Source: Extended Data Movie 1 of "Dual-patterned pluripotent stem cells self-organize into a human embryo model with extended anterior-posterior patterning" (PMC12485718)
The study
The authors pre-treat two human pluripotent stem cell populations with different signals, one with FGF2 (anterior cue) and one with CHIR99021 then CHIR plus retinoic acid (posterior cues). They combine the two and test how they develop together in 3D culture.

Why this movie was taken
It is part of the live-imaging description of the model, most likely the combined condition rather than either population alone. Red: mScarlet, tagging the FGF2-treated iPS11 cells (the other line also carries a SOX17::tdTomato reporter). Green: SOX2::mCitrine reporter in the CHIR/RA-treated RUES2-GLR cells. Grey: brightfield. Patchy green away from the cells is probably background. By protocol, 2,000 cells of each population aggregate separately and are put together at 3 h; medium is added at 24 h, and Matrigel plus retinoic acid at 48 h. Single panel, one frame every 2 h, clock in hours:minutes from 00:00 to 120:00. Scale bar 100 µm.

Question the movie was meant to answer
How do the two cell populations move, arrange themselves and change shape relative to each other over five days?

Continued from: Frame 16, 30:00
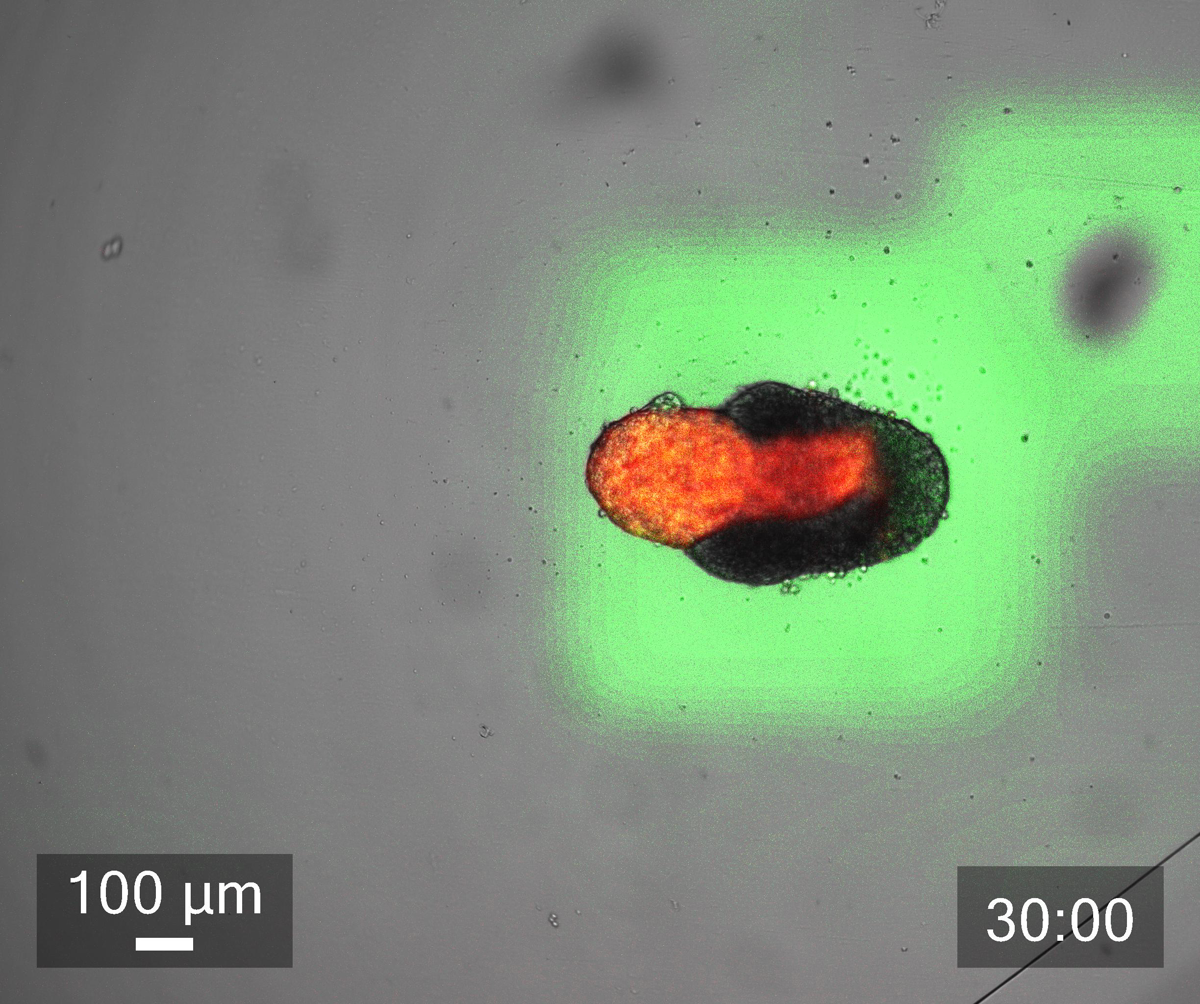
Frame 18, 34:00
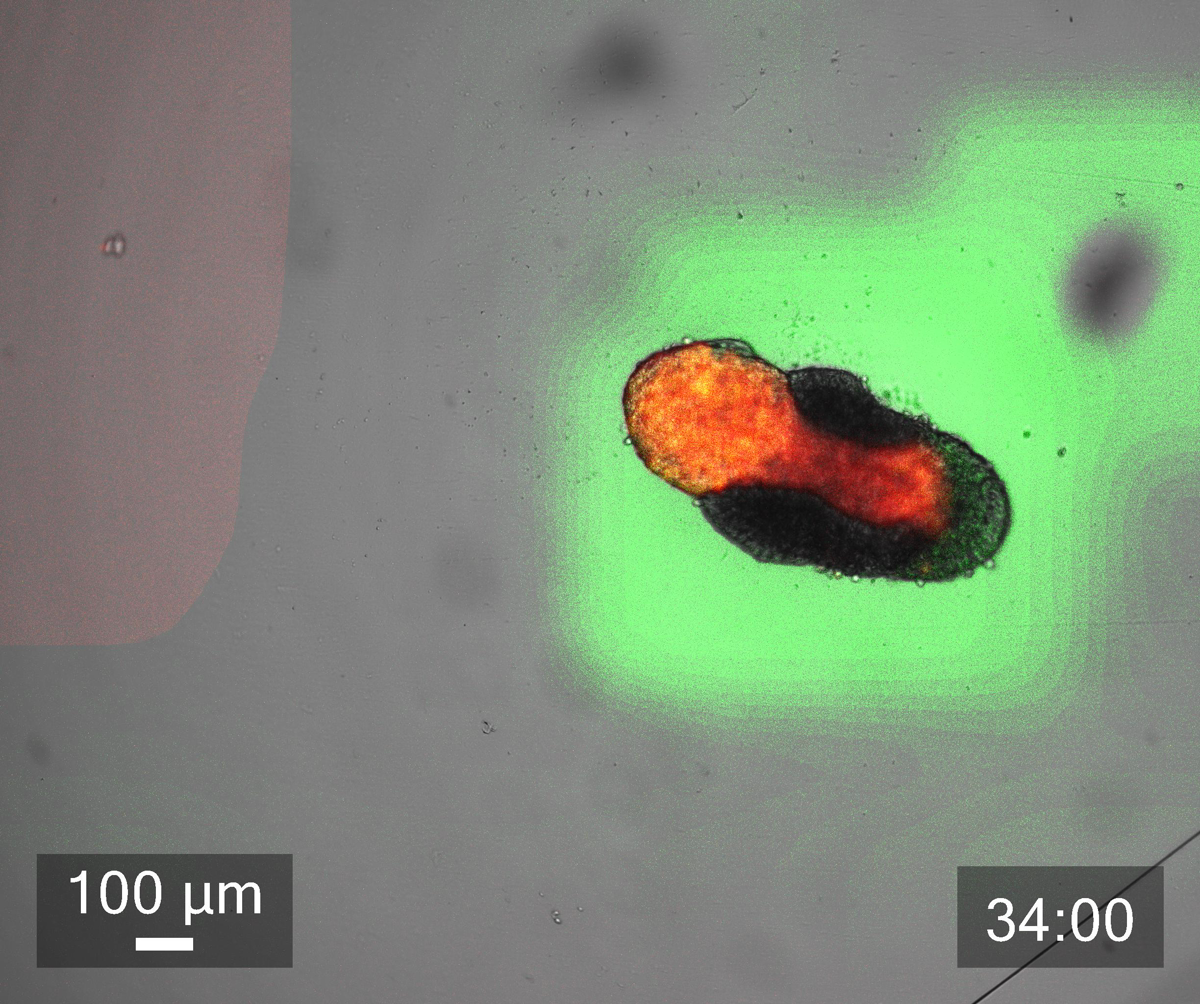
The fused body goes on lengthening, and its FGF2 domain is being remodelled into a dumbbell. Overall length rises from about 625 to 660 to 700 µm in two similar steps, so true elongation now looks likelier than the changing tilt I favoured at 30:00, though some roll is possible. Cell division probably contributes, but so may rearrangement: the mScarlet-positive neck thins from roughly 150 to 115 µm at its middle, while its inner end stays broad and the free head becomes rounder and slightly larger.

The SOX2-low collar presses against that waist, and the notch between head and collar deepens. Surface tension in the collar could squeeze the softer core, or RUES2 cells could be spreading over it, which would also explain the dim waist. The boundary remains sharp.

The SOX2-positive tip stays about 100 µm deep, so most of the gain lies elsewhere. A thin, mScarlet-negative blister widens on the head, perhaps a fluid-filled bleb or loosely attached cells.

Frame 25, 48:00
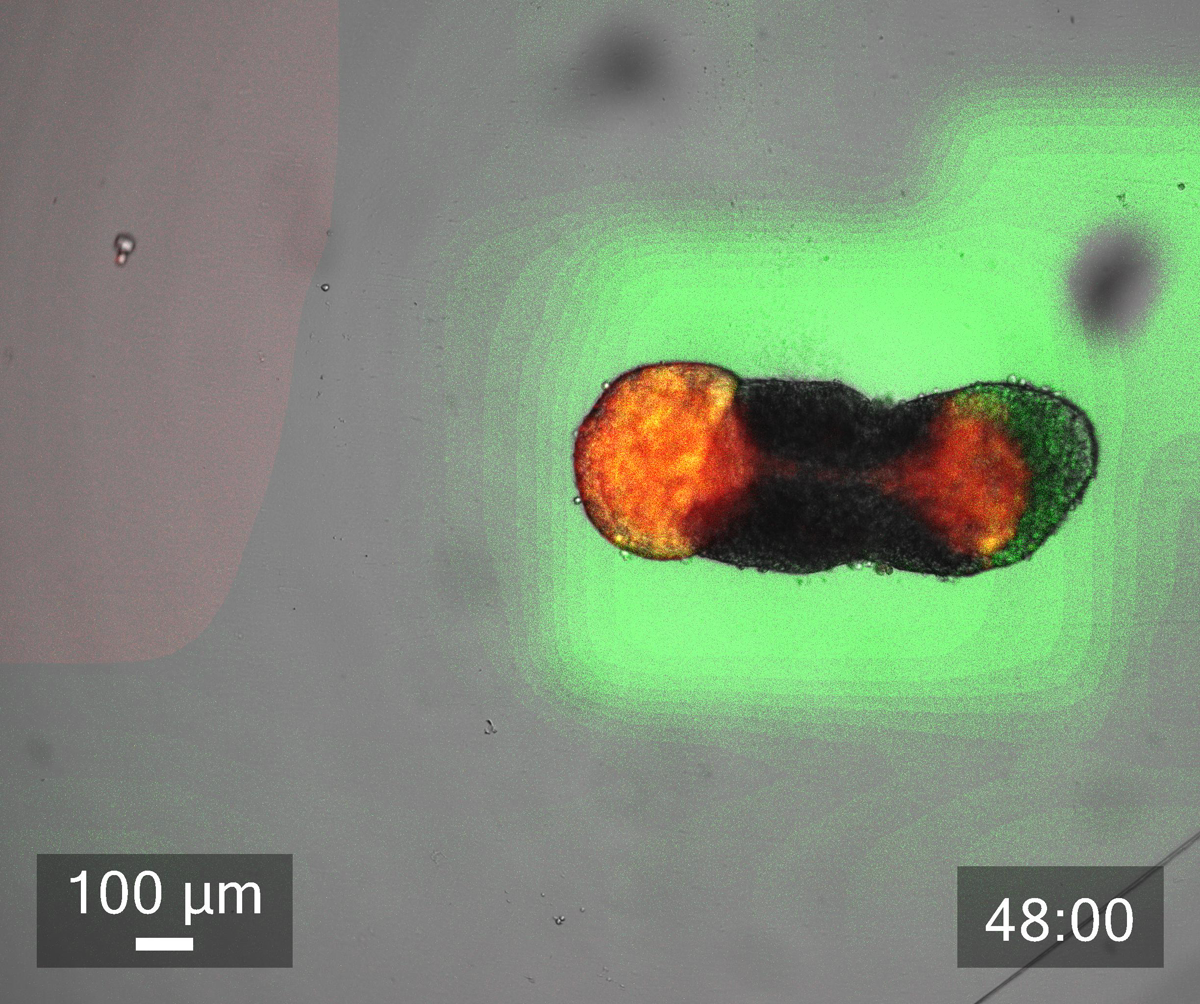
The RUES2 collar now narrows the FGF2 tissue into two lobes joined by a thread, while the whole body goes on elongating, from about 700 to 910 µm. The body gains length whichever way it turns, so growth or rearrangement fits better than changing tilt, though the pace eases after 40:00, from about 20 to 12 µm per hour.

The mScarlet-positive waist thins to a faint thread roughly 30 µm wide by 46:00. Meanwhile both lobes widen, the inner one from about 155 to 265 µm and the free head from about 255 to 335 µm, and total mScarlet area grows by about a quarter. Tissue may be displaced from the waist into the lobes, perhaps with the collar closing like a contractile ring, but growth of the lobes themselves contributes too. Dense collar tissue could also hide part of the core. After 44:00 the collar also shades the head's base and is probably spreading over it.

The SOX2 reporter becomes brighter and more continuous in the RUES2 tip, perhaps as neural-like progenitors accumulate. The collar shows little reporter, consistent with another fate, possibly mesodermal, but tissue this dense and dark could also mask it. The blister disappears by 38:00, so it was transient.

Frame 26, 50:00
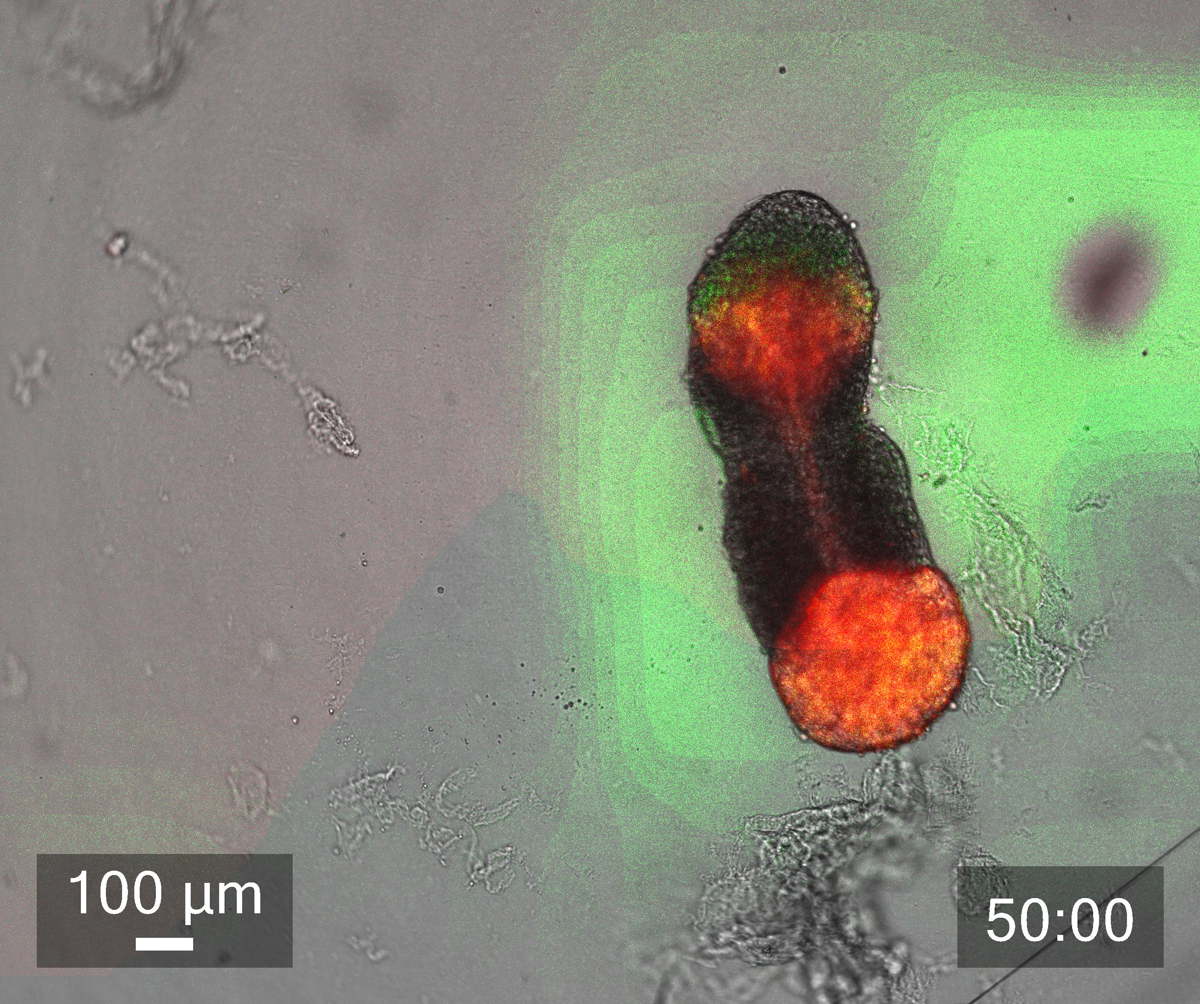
The FGF2 tissue is still one continuous structure: an mScarlet-positive strand about 30 to 40 µm wide runs along the collar's axis from the inner lobe to the free head, so the RUES2 collar has narrowed this bridge without visibly cutting it.

The whole body swings by roughly 100° and irregular, gel-like strands appear around it, so the protocol's Matrigel and retinoic acid were probably just added. Handling therefore explains the turn, and perhaps the rounder look of the head and some of the rise in projected length from about 910 to 990 µm, since projected area also jumps by about 15% in this one step. In other human gastruloids, an early retinoic acid pulse followed by Matrigel and more retinoic acid at 48 h supports neural tube and somite formation [PMC11469962], but two hours is too soon to credit it with any shape change here.

The SOX2 reporter is now clearest beside the FGF2 boundary and weaker at the tip's outer edge. A new optical section or lower background could explain this, so loss of SOX2 is not established.

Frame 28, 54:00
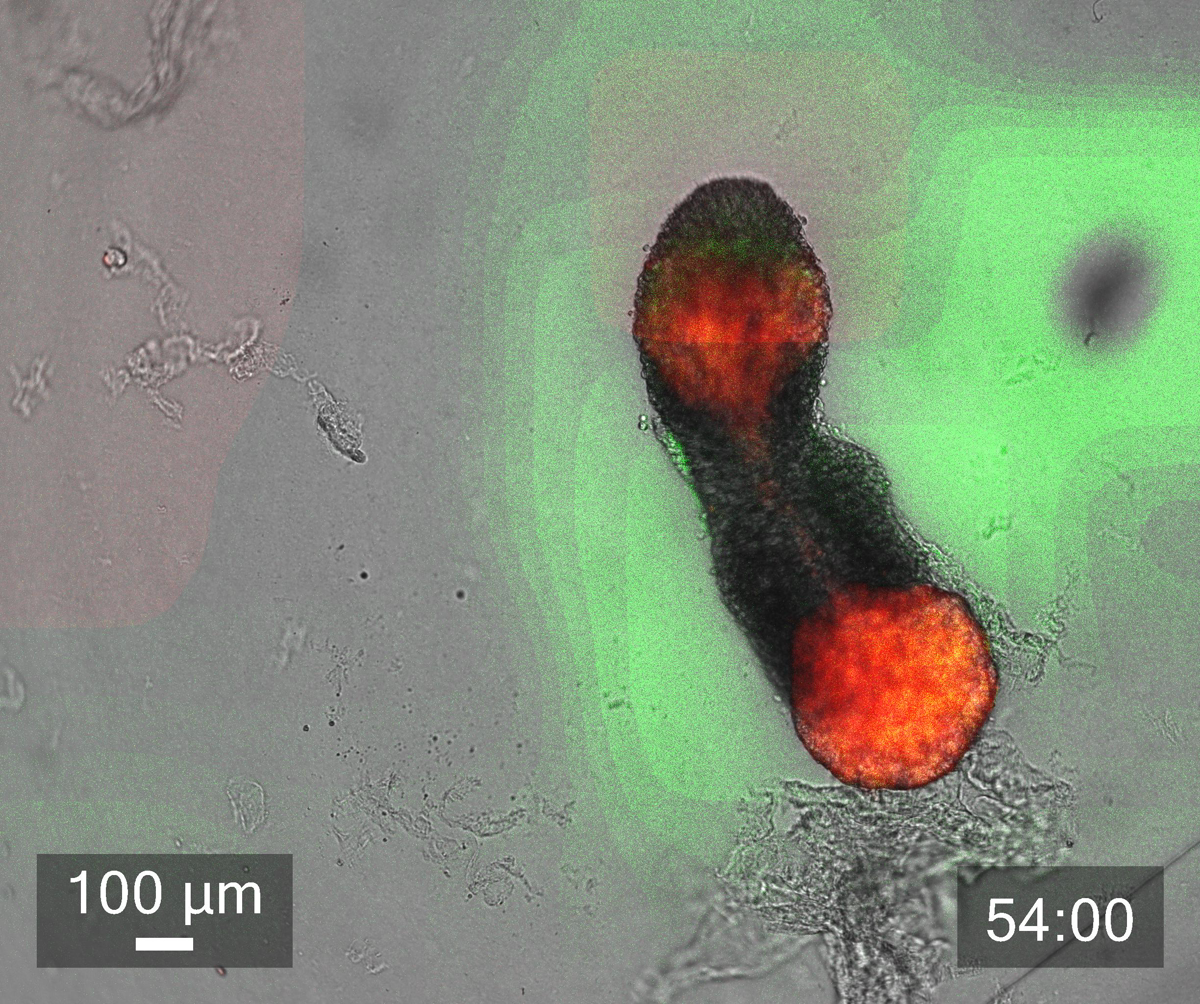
The fused body is lengthening again, and most of the gain lies in the SOX2-low RUES2 collar. Overall length rises from about 990 to 1,020 to 1,100 µm, while the centres of the two FGF2 lobes move roughly 90 µm apart. Collar width stays similar, which fits growth or directed rearrangement within this tissue, such as convergent extension; rounding under surface tension would do the opposite. Because the gain is uneven and the body also bends at the waist, some flattening or tilt may contribute.

The mScarlet-positive bridge becomes fainter and beaded, as expected if a passive core is being drawn out by the extending collar. Overlying RUES2 tissue could also be masking it, so a break is not shown. The free head expands slightly, from about 335 to 355 µm across.

This pace exceeds the average before 48 h, but acceleration by Matrigel or retinoic acid is not established. SOX2 reporter looks weaker at the tip, though shifting background makes that unreliable.

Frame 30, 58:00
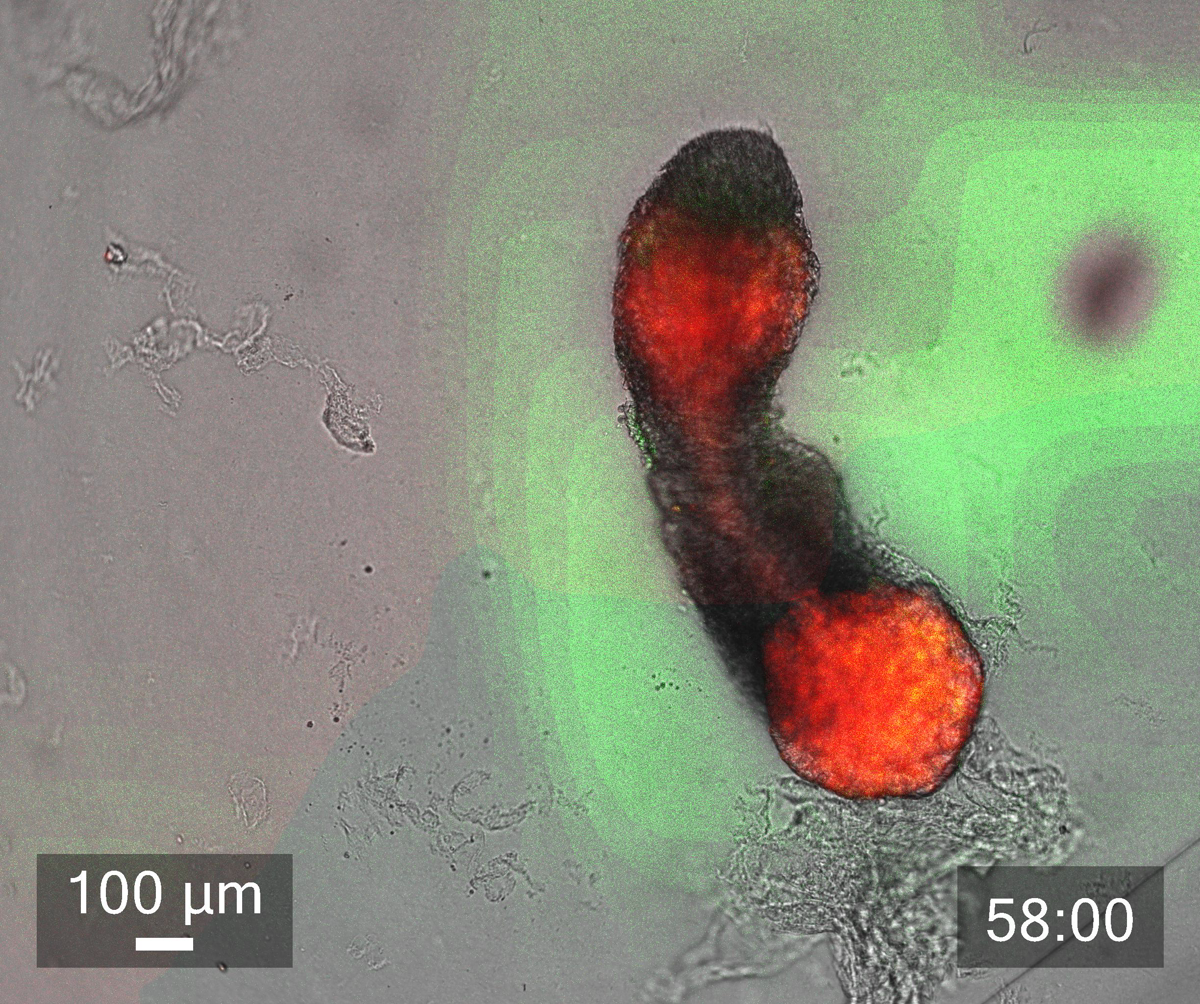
The body keeps elongating at a steady pace, but the growth is now more widely shared. Length rises from about 1,100 to 1,130 to 1,185 µm, with the FGF2 lobes moving only about 35 µm further apart while the RUES2 tip extends from about 120 to 160 µm. The free FGF2 head also swells slightly, to about 380 µm, so proliferation probably contributes alongside rearrangement.

The SOX2-low collar is changing shape. One shoulder rounds into a distinct, smooth-edged lobe, and the groove between it and the inner FGF2 lobe deepens as the body bends there. This may be local growth or tissue becoming epithelial; it is too early to call it a somite.

The mScarlet-positive bridge runs unbroken to the head again, so its fading at 54:00 was weak evidence for stretching and came at least partly from stepwise changes in displayed signal across the collar. SOX2 reporter remains only faint beside the FGF2 boundary.

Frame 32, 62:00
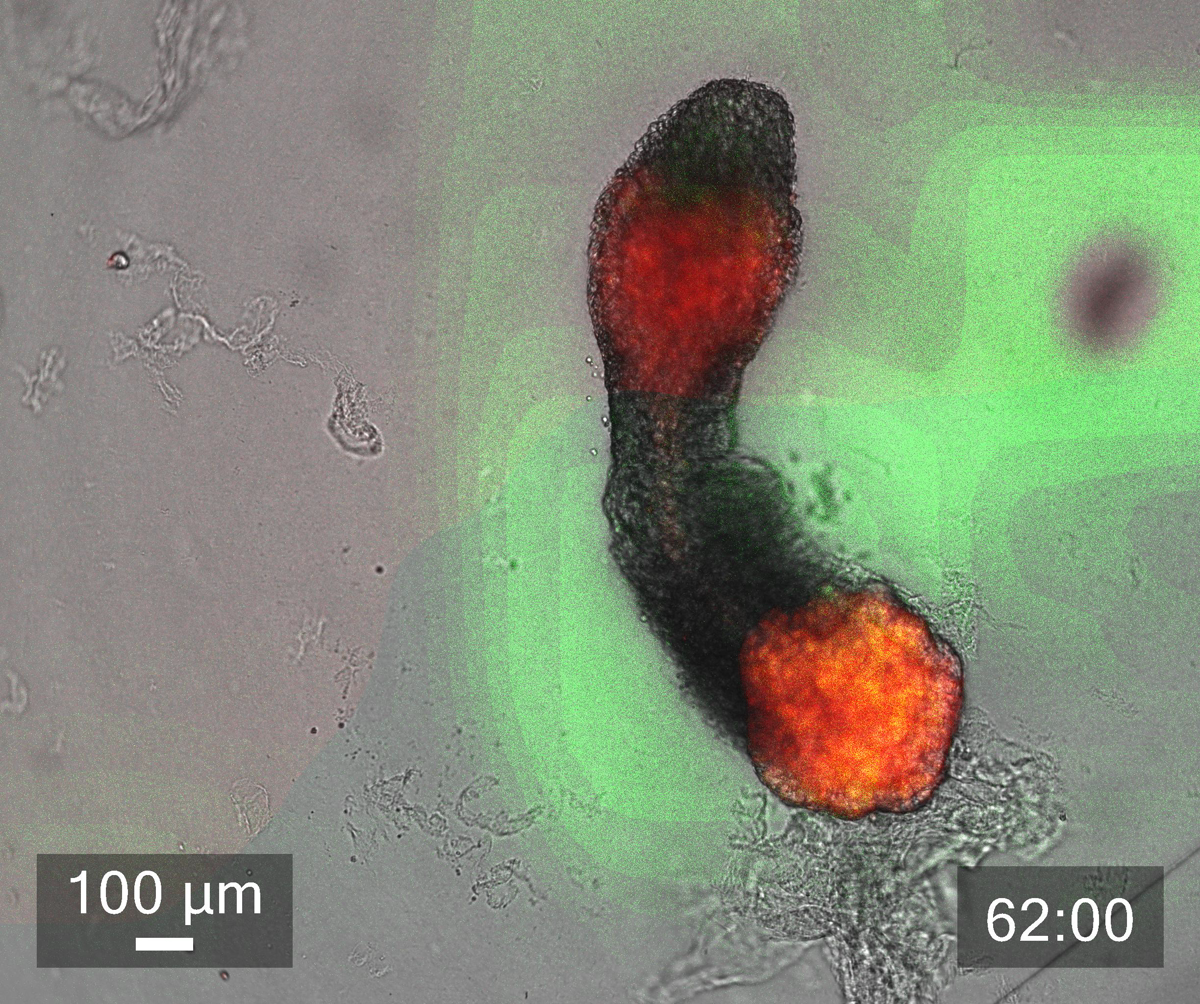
The body keeps elongating, from about 1,185 to 1,255 to 1,300 µm, while the RUES2 collar just behind the inner FGF2 lobe narrows only slightly, from roughly 240 to 225 µm. The two FGF2 lobes move about 40 µm or more apart. Lengthening with a little narrowing is compatible with convergent extension, but the narrowing is too small to show it, and cell division or a slight roll could account for much of the change. The SOX2-low tip gains only about 15 µm, so most of the lengthening lies elsewhere.

The FGF2 head grows slightly, and its smooth outline becomes scalloped, perhaps as its outer cells organise into small epithelial folds or buds. The collar's rounded shoulder now merges with darker, thicker tissue, which gives no support to it becoming a somite. Loose cells persist beside it, probably shed or dying.

Loss of the mScarlet bridge near the head is not evidence of a break, because displayed signal drops abruptly along a straight line across the neck. The head's stronger mCitrine-channel signal likewise does not establish SOX2 expression.

